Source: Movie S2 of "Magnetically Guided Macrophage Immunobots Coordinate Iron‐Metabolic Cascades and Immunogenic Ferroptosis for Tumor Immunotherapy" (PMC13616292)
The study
The authors combine mouse bone marrow-derived macrophages (BMDMs) with LPS-modified magnetic microrollers (LMRs), to make cell-based microrobots for solid tumor therapy. Each LMR is a 5 µm silica sphere with one hemisphere coated in about 60 nm of iron-platinum (FePt) and LPS attached to the other through biotin and Cy3-streptavidin. They test magnetic steering, macrophage state and antitumor effects.

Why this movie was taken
It belongs to the step in which BMDMs are co-incubated with LMRs (24 h in the standard protocol). It is a single-panel brightfield time-lapse in grey, with no fluorescence channel shown; the small dark round objects match the LMRs in size, though nothing in the frames labels them. The LMR-to-cell ratio for this movie is not stated. Scale bar 50 µm. The frames are marked "4x speed-up" but carry no clock; frame interval and total duration are not given.

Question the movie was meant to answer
How do macrophages and microrollers interact over time when cultured together, and does the position of the particles relative to the cells change?

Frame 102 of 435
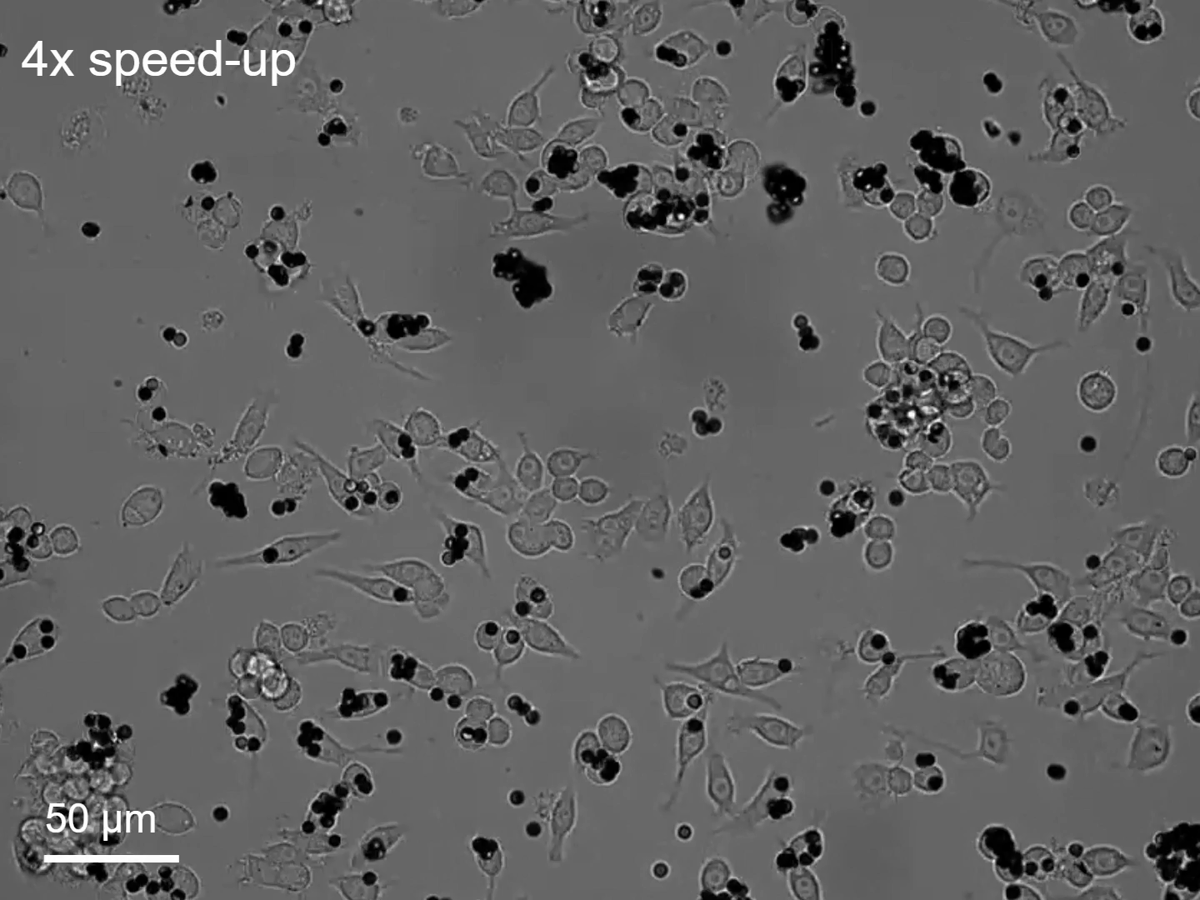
Bone marrow-derived macrophages are sharing a dish with particles they are equipped to eat. A macrophage normally probes its surroundings with actin-driven protrusions, binds a particle through surface receptors, wraps membrane around it and closes a phagosome, which then matures by fusing with lysosomes. Here the probable targets are LMRs, 5 µm spheres whose metal cap blocks light. Their LPS can signal through CD14 and TLR4 and push macrophages toward an inflammatory state, while scavenger receptors or adsorbed serum proteins probably help bind the sphere itself. The experiment asks whether contact leads to lasting capture, which would let a magnet steer the cell.

At this point the interaction is already well under way. Many macrophages have one to several particles within their outlines, including spindle-shaped cells and a rounded pair in the sparse central area that is packed with them. Loading is very uneven: neighbouring cells are empty, and single particles and large aggregates still lie free. Cells also crowd around particle-rich clumps, perhaps because several are competing for the same target. Spread, elongated cells with long processes suggest an adherent, probably motile population, while a few grainy remnants may be dying cells. A single brightfield plane cannot separate engulfed particles from those resting on the surface; particles that travel with a cell would favour firm attachment or uptake.

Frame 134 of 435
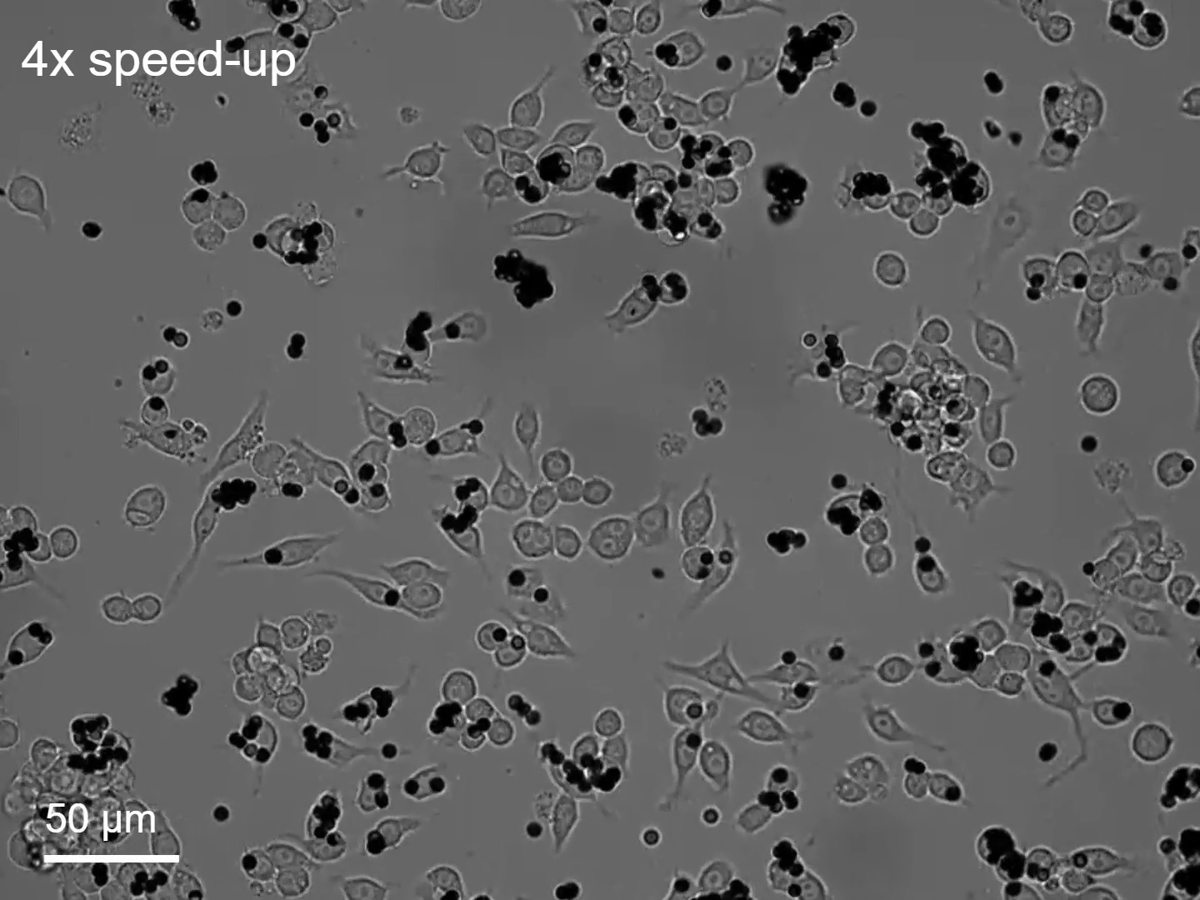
Macrophages are now seeking out and capturing free particles. An elongated cell left of centre crawls up to a large loose aggregate, touches it, then stretches out with a long trailing process while the clump is drawn into an elongated row. Actin-based adhesion and contractile pulling probably drive this, although the clump may be too large for one cell to engulf whole. At the edge of the right-hand cluster, a cell with spiky protrusions takes hold of a formerly free trio and shifts it about 10 µm inward.

Untouched aggregates barely move, so flow or drift is an unlikely cause; the cells are moving their cargo. Lower down, loaded macrophages travel and regroup with particles still attached, which supports firm binding or uptake without distinguishing them.

Beside the bright cell cluster, an elongated macrophage abruptly contracts into a grainy, blebbed body and stays that way, consistent with apoptosis. It carried no obvious particles, so particle overload is not the clear cause.

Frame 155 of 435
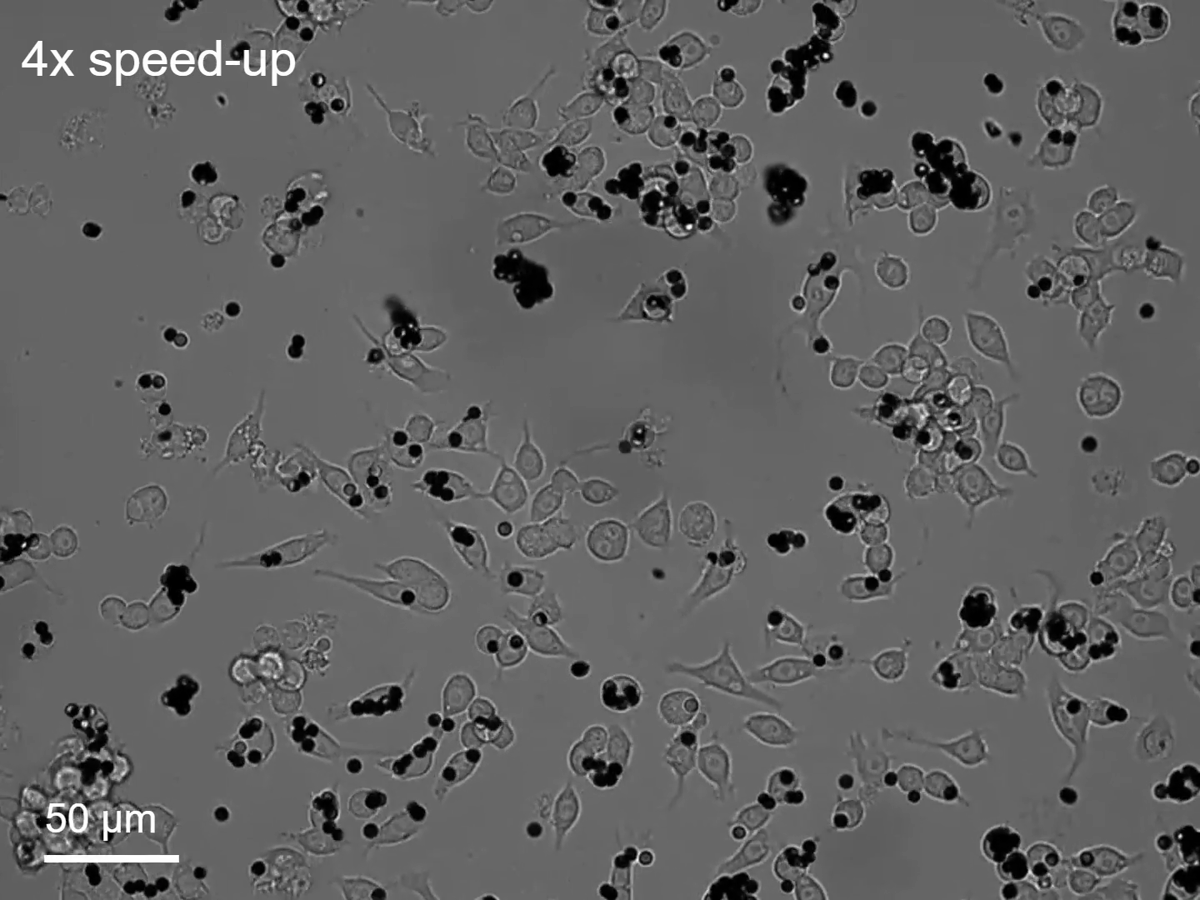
Macrophages are now moving from catching particles to hauling them and packing them in. Left of centre, an elongated cell drags its whole clump about 40 µm, leaving a thin process behind, so its adhesion and traction can shift cargo as large as itself. In the centre, another elongated cell reaches a free trio, seizes it and pulls it back roughly 25 µm while keeping a long tail.

The strongest hint of engulfment is in the lower centre: a cell stretched along a row of particles crawls away, spreads, then rounds up with several packed inside its outline. Internalisation would explain this, probably with cytoskeletal gathering of phagosomes, although surface-held particles folded over the cell could look similar. Nearby, two touching macrophages separate and each keeps part of the shared cargo, so contact also redistributes particles between cells.

Untouched pairs and singles stay put, which again points to cell-driven transport.

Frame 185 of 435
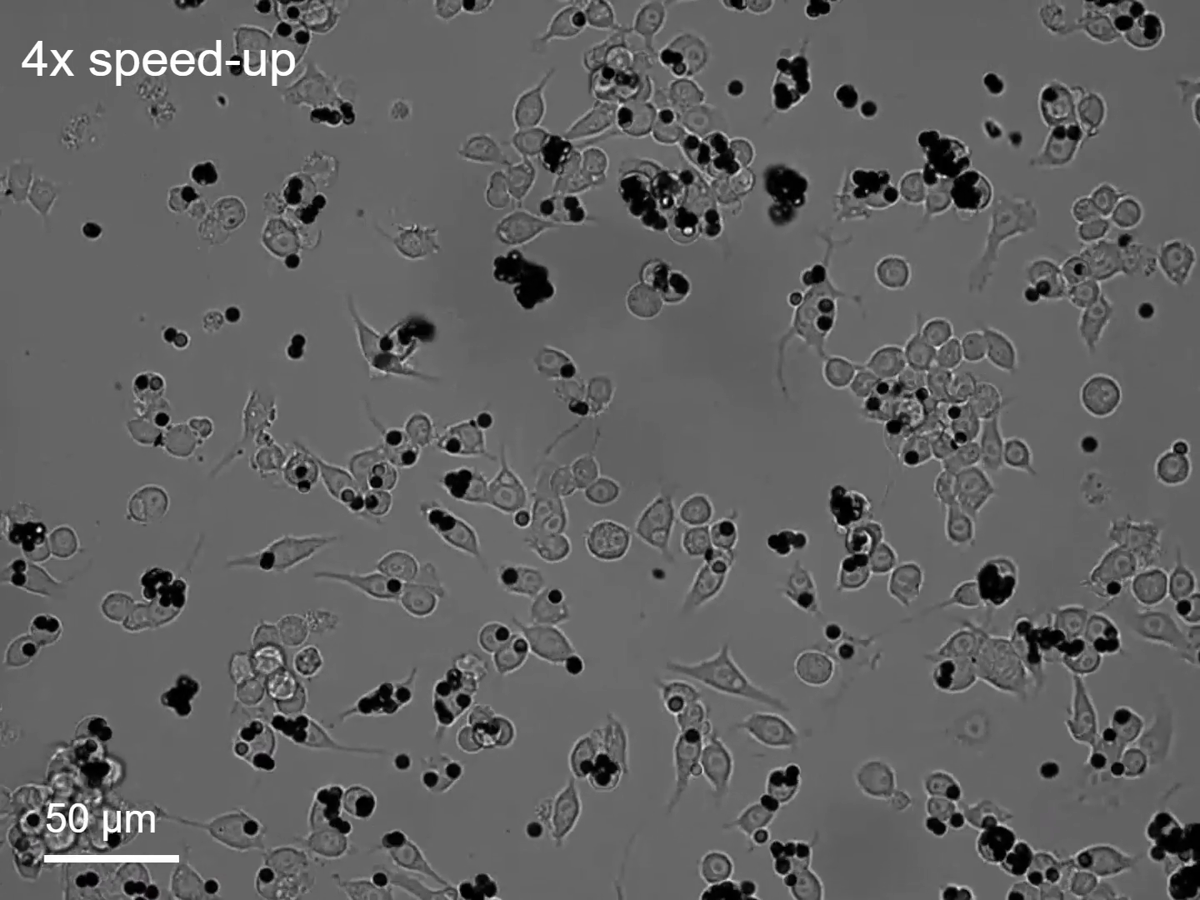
Loaded macrophages now carry their cargo as a unit. In the lower centre, the rounded cell packed with several particles leaves its place and crawls nearly 90 µm down and left. Its particles stay with it throughout, although the load opens along one side of the cell and repacks on the way, so firm attachment is clearer than uptake.

Gathering continues. The cell to its left draws a loose row into a compact load, and farther right a formerly exposed clump becomes packed inside a rounded outline with a trailing process, which suggests engulfment. At the top, the long aggregate breaks late in the interval, probably because macrophages pull on it.

Cell contacts are changing too. Left of centre, a broad, oval profile parts into two rounded cells of similar size, while an elongated neighbour slides its single particle past their junction. Two outlines could already be made out there earlier and no cell rounded up first, so the separation of overlapping macrophages explains this better than division. A new pair of cells is therefore not, by itself, evidence that the population is growing.

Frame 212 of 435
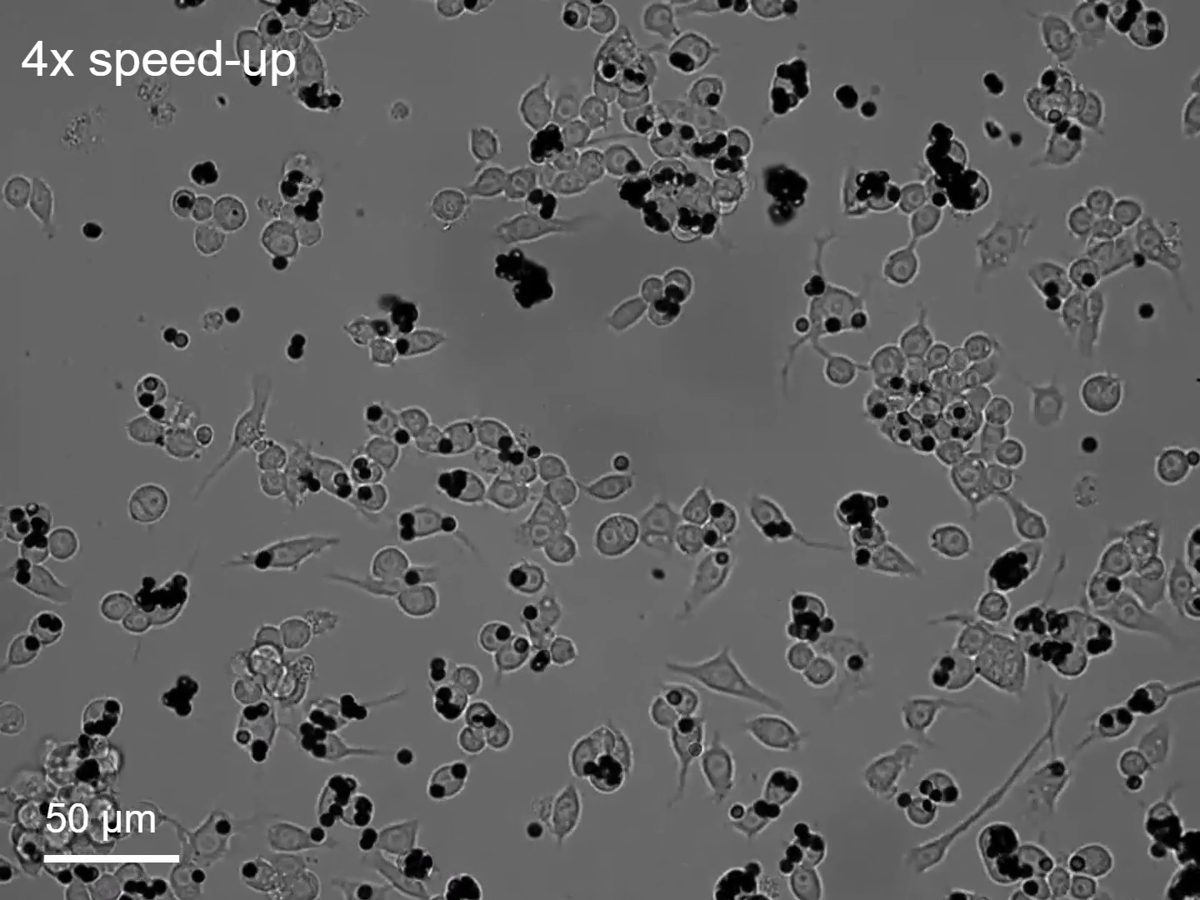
Macrophages are now dividing while others gather particles. Right of lower centre, a particle-free round cell becomes irregular and grainy, then resolves into two smooth, round cells of similar size that stay side by side. This order fits mitotic rounding, surface blebbing at division and cytokinesis, and is good evidence that some of these cells proliferate. The dividing cell held no obvious particles, so how a load would be shared between daughters remains untested.

Just above, a macrophage that already carries one particle reaches a free clump, pulls it in and carries it about 30 µm down to the new pair, along a thin strand that already joined it to a cell there, probably adding a nearby single particle. The clump packs against its rounded outline, then hangs outside it as a row, then bunches again, so much of this cargo is probably held at the surface for now.

To the right, an exposed row is stretched and partly pulled away by one cell, then gathered back into the cell cluster, so opposing traction can rearrange shared cargo before it is secured. The large aggregate above centre and several isolated spheres remain unclaimed, so capture still depends on cells reaching and gripping their targets.

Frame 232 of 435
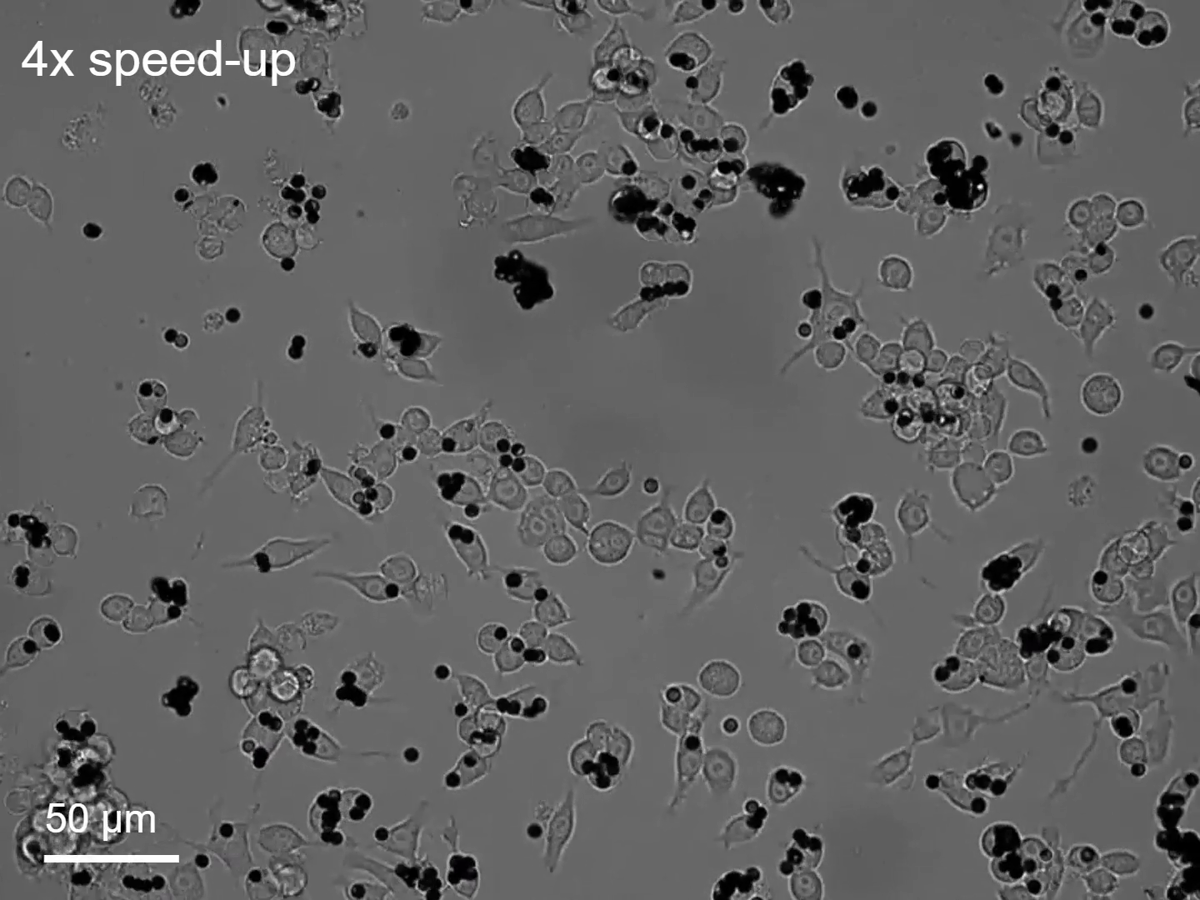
Macrophages keep gathering cargo, but some of it turns out to be only held. In the sparse centre, the particles that looked packed into the rounded pair spread into a row where these cells meet an elongated neighbour. At least part of that load was therefore probably shared at cell surfaces rather than enclosed.

Elsewhere transport continues. Right of centre, an elongated cell carries its two particles about 40 µm to a loaded group. A thin strand already tied it to that group, and it draws out a new tail behind it as it goes, so a strand can act as a return path. The large unclaimed aggregate beside the upper cluster finally shifts and stretches toward it, suggesting that cells there have begun to pull. By contrast, one lone sphere is nudged back and forth beside a cell without being secured, so contact alone is not capture.

Two particle-free cells below centre retract and stay round, possibly entering mitosis; neither has divided. At upper left, several loaded cells look grainy at the end, but outlines fade all over the field in the same frames, so a brief loss of focus explains this and there is no sign that death is returning cargo to the dish.

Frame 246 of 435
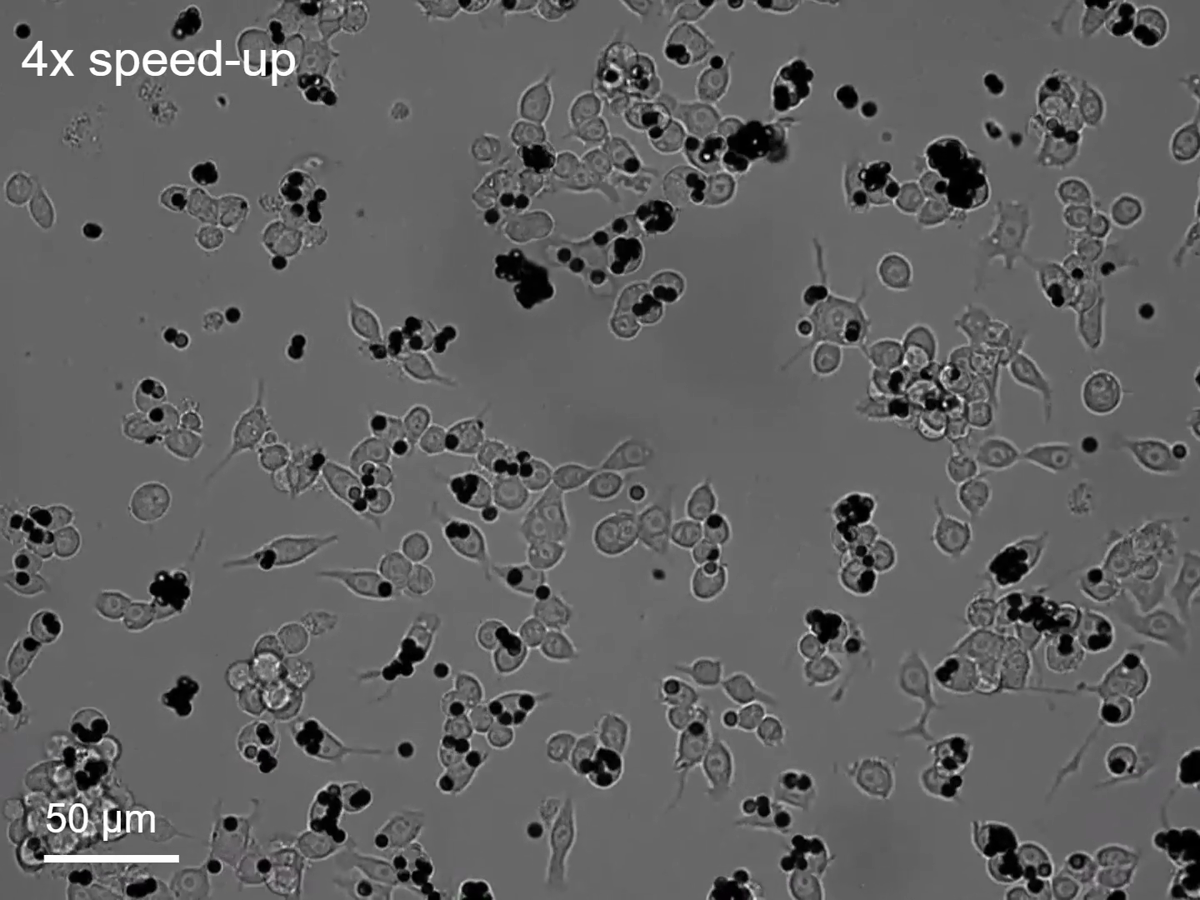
Macrophages are pulling in one large aggregate while neighbouring loads are rearranged. Cells of the upper cluster draw the previously unclaimed clump about 20 µm to their edge, where it overlaps their outlines, so the earlier shift was the start of real traction. From the same cluster, a compactly loaded group moves out, then flattens, and its particles scatter across a thin sheet reaching toward the other large aggregate. Actin-driven spreading probably carries attached or internalised particles apart, so a tight load can reopen without being released.

Left of the sparse centre, another tight load is strung into a row, and three of its spheres end up bunched at the outer edge of the cell that held them. Cargo exposed like this is probably only weakly gripped.

Below centre, both rounded, particle-free macrophages are replaced by pairs of smaller cells, one after the other. This supports mitosis and cytokinesis, and since neither parent carried obvious cargo, division should lower the average load per cell.

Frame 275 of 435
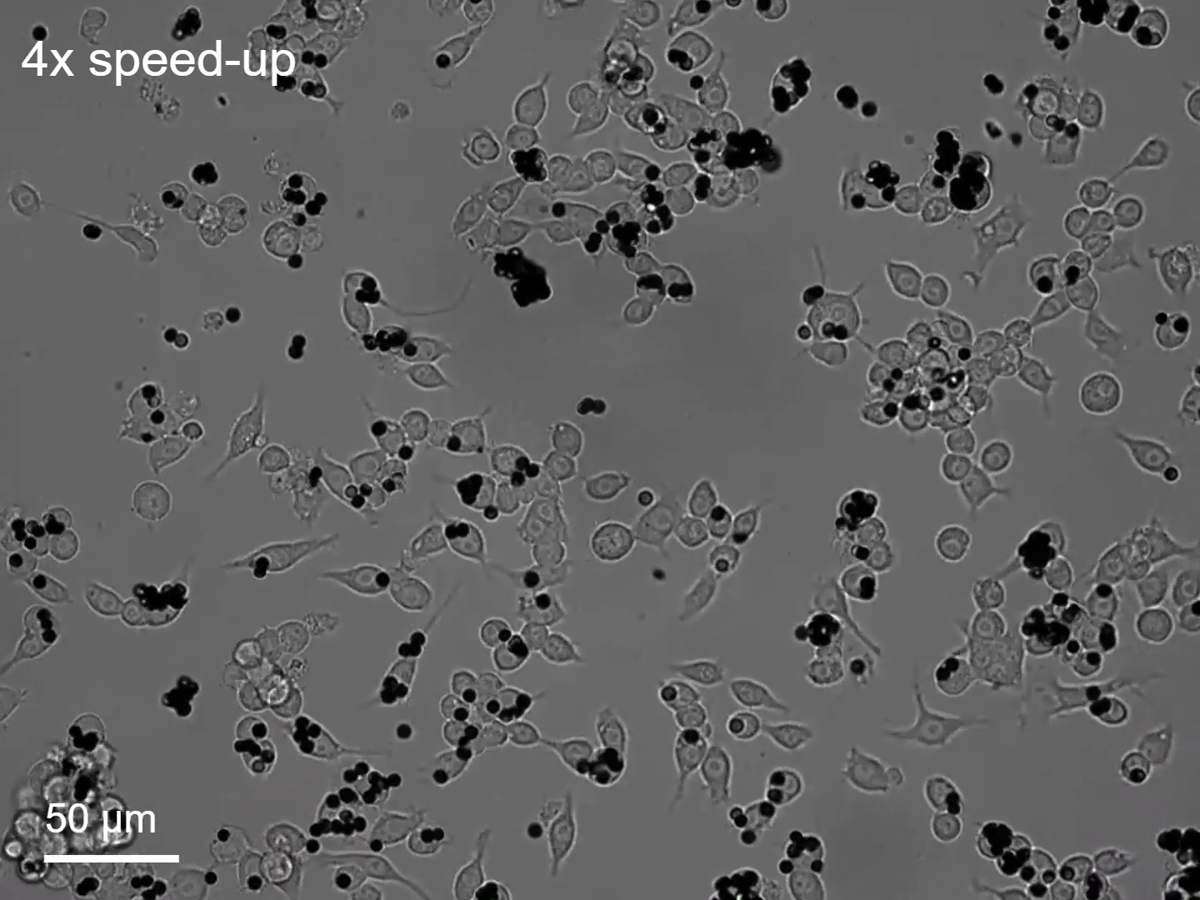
Macrophages keep reworking cargo they already hold, and some of it gets away. Left of the sparse centre, the three spheres at the outer edge of a loaded cell come free and shift in abrupt steps, about 60 µm in all, into the sparse centre, where they stop. No visible cell carries them, so a weak grip probably gave way; local flow or magnetic attraction between metal caps cannot be excluded. Cargo is therefore lost as well as gained.

Below the upper cluster, some of the particles scattered across a thin sheet are drawn back to a compact group, while others stay spread on a neighbouring cell. At left, a tight clump is pulled out into a row across neighbouring cells, then partly regathered. Near the bottom, a second loaded cell crawls up to a compact load, and on contact the two open into many separate spheres.

Left of lower centre, an elongated macrophage reverses its trailing process from one end to the other and its load splits into two groups, probably because it repolarises while pulling on incompletely secured particles.

Right of centre, an elongated macrophage with a long tail travels to a round, particle-free cell and settles against it, so this new pair forms by contact rather than division. The large central aggregate remains unclaimed.

